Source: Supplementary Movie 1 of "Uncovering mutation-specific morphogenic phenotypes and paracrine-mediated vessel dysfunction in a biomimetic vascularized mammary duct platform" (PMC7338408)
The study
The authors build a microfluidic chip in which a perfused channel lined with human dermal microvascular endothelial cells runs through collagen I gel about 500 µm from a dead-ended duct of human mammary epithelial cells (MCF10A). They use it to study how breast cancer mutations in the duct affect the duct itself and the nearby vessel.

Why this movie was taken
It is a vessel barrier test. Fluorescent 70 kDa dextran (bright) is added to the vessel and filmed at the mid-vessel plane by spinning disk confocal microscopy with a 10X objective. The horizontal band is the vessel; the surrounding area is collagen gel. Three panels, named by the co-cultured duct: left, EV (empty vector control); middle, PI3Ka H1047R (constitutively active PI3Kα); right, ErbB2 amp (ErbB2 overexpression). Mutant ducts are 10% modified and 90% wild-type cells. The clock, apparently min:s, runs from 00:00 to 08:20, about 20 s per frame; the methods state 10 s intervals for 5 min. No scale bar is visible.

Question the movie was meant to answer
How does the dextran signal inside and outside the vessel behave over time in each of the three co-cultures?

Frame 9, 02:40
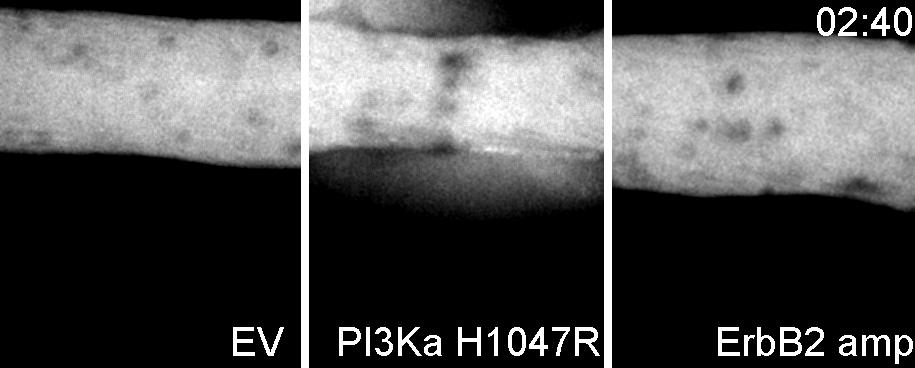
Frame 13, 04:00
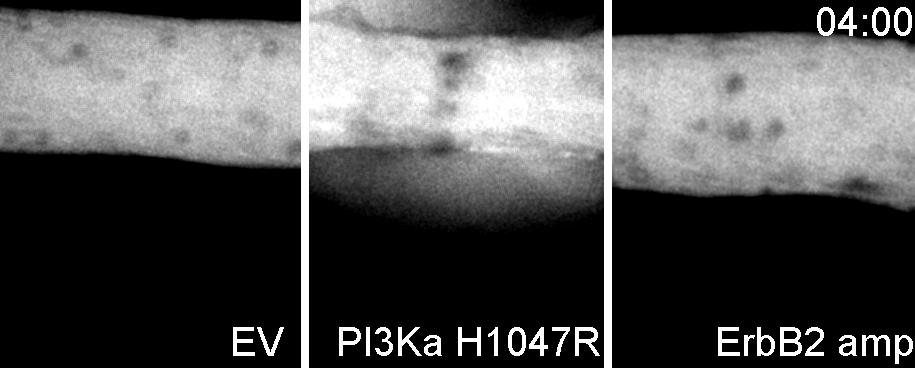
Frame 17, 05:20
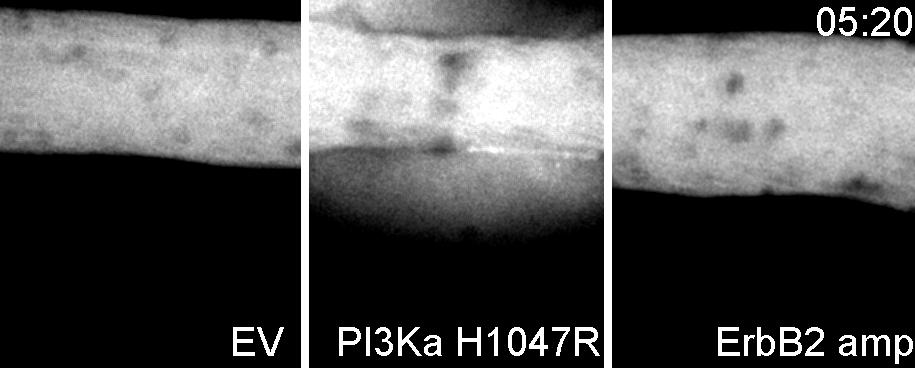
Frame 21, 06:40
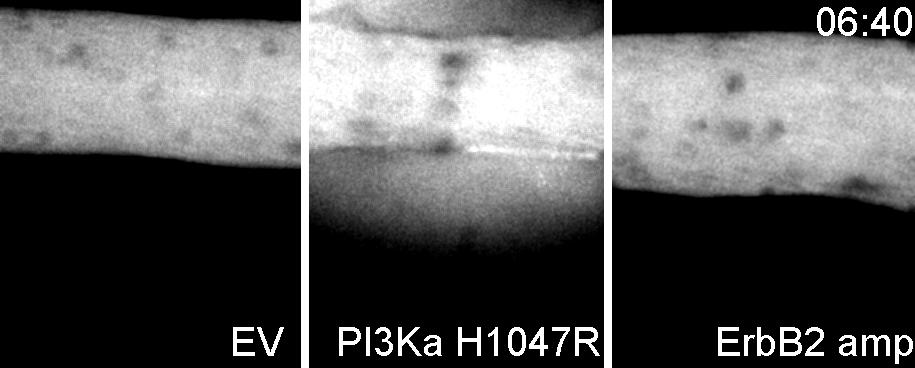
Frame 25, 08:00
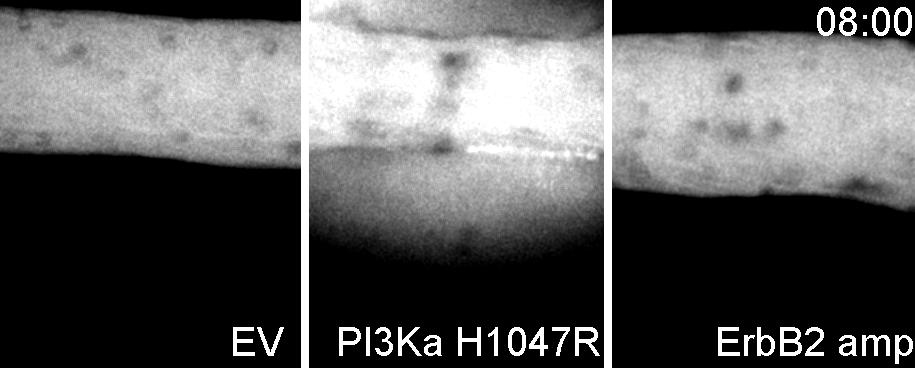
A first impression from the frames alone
A second upper leak appears during recording beside gel that had been dark. Seen: a separate dim dome appears against the upper wall at about frame 7, with darker gel between it and the older cloud. It brightens from the wall and the two merge by about frame 13. Inference: a new gap may have opened during filming, so barrier failure may be spreading cell by cell. A slower leak already present may instead have crossed the display threshold, or tracer may have arrived from out of plane. Separating these would distinguish progressive failure from pre-existing patchy damage.

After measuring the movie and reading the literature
"New" vessel leak was brightening before it showed
In the one PI3K-mutant co-culture vessel filmed, a second patch of leaked dye becomes visible on the far wall at about two minutes, but brighter pixels at that wall were already rising about a minute earlier, so it is most likely a weak leak emerging above a black display cut-off rather than a hole that opened at that moment.

One dome in one vessel was studied; raw data, depth imaging, junction imaging and a replicate are unavailable, so mechanism is untested.

The patch is real. Beside the PI3Kα H1047R duct, a dome of dextran becomes visible on the upper wall at about frame 7 (2 min), separated by black gel from the older cloud; they merge by about frame 13. It appears in 0 of 2 control vessels, whose edges brighten far less. Dye falls steeply away from the wall there (34 grey levels at frame 14) but not where gel fills sideways from the old cloud, so the source lies at or near this wall. It is weak: its peak along the wall is lost by about frame 21.

The inference that a gap opened at that time is not supported. Dark values are cut off: gel reads zero until it crosses the display threshold, so time of appearance is not time of onset. Edge pixels bright enough never to be clipped rise at the dome by frame 4, with fitted onset near frame 2; artificial onsets at frames 5-7 were recovered correctly. Subtracting neighbouring wall, a line from frame 1 fits better than an onset at frame 6.5 in 36 of 36 overlapping fits, and better than any step in 34 of 36. A sudden opening injected at frame 7 would have favoured the step.

Several measurements limit this. The early edge rise occurs in 14 of 14 wall bins, so it is not specific to the dome. The right half of the dome starts later, at frames 3.5-4.3. The subtracted test is coarse: a ramp starting at frame 7 can return anything from 3.0 to 9.8, and in 4 of 36 fits the onset range passes 6.5. Growth is more gradual than an ideal constant leak. Thus a frame-7 opening is unlikely, but a leak that began or widened over the first 80 s is not excluded. Dye passing around the vessel is a poor sole cause, as simulation with assumed scale gives a faint, flat profile.

The likeliest account is patchy leakage already under way, a weak site becoming visible as the gel fills. The paper reports raised permeability as one value per vessel and weakened VE-cadherin; its four figures and the supplementary passages read show no leak sites or timing. Local plumes in microvessels, including HMVEC vessels, are established, also beside breast cancer cells. The lesson is modest: display cut-off can imitate progressive barrier failure.

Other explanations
1. A new gap opening at about frame 7: 0.04. Against: edge rise by frame 4; 36 of 36 fits prefer a line to an onset at 6.5; a step injected at 7 was preferred over a line in 100% of trials, but the data prefer the line in 34 of 36.
2. A leak that started or widened slowly at frames 2-5: 0.18. For: flat frames 1-3, gradual growth, later onset at x262-275 (3.5-4.3), coarse excess test. Against: the whole upper wall and the lower cloud share the early flat stretch, and no kink is needed by the fits.
3. Tracer coming around the vessel or from out of plane as sole cause: 0.08. Against: a wrap-around simulation gives a flat profile at the far wall (1.4 to 1.2 over about 20 px at frame 9; 0.7% of source level, 4.5% by frame 26), unlike the steep dome. Scale, D and source arc were assumed. For: the lower cloud is brightest opposite, x~225, and the late along-wall peak disappears. A source slightly off the plane on the same wall cannot be separated from the best explanation.
4. Display or haze artefact with no local source: 0.02. Against: control edges rise far less; the wallward gradient persists once unclipped. The timing of appearance is nonetheless a display effect in the best explanation.

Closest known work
Nearest: PMC5819713 (passages opened): says focal leaks, localized plumes of fluorescence, occur in HUVEC and HMVEC microvessels at 5 min imaging and mentions transient focal leaks. Same: local dye plumes in gel-embedded microvessels of this broad type. Differs: no mutant duct, no onset analysis.
PMC10623725 (passages opened): counts focal leaks per cm, increased at day 4 beside breast cancer cells. Differs: brain endothelial-like cells, direct tumour contact, days.
PMC9636829 (passages opened): leak sites imaged live in 3D microvessels after chemical injury. Differs: imposed injury.
PMC7338408: source, opened. PMC6491734 and PMC5741747: search results only, not opened.
Left as new: only the onset measurement at one site in one vessel.

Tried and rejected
First wall detection was upset by dark nuclei at x140-150; redone. First diffusion simulation returned nothing; rerun on a coarse grid. Time of first visibility rejected as onset (black clipping). Wallward gradient after frame 14 rejected as an onset test, since simulation shows it settles within a frame or two for any start; kept only as evidence of a local source. The narrow onset range in a check (1.9-3.0) was judged over-precise after the wider injection test in a check. Drift and repeated frames excluded. Simulation scale and D are assumptions.

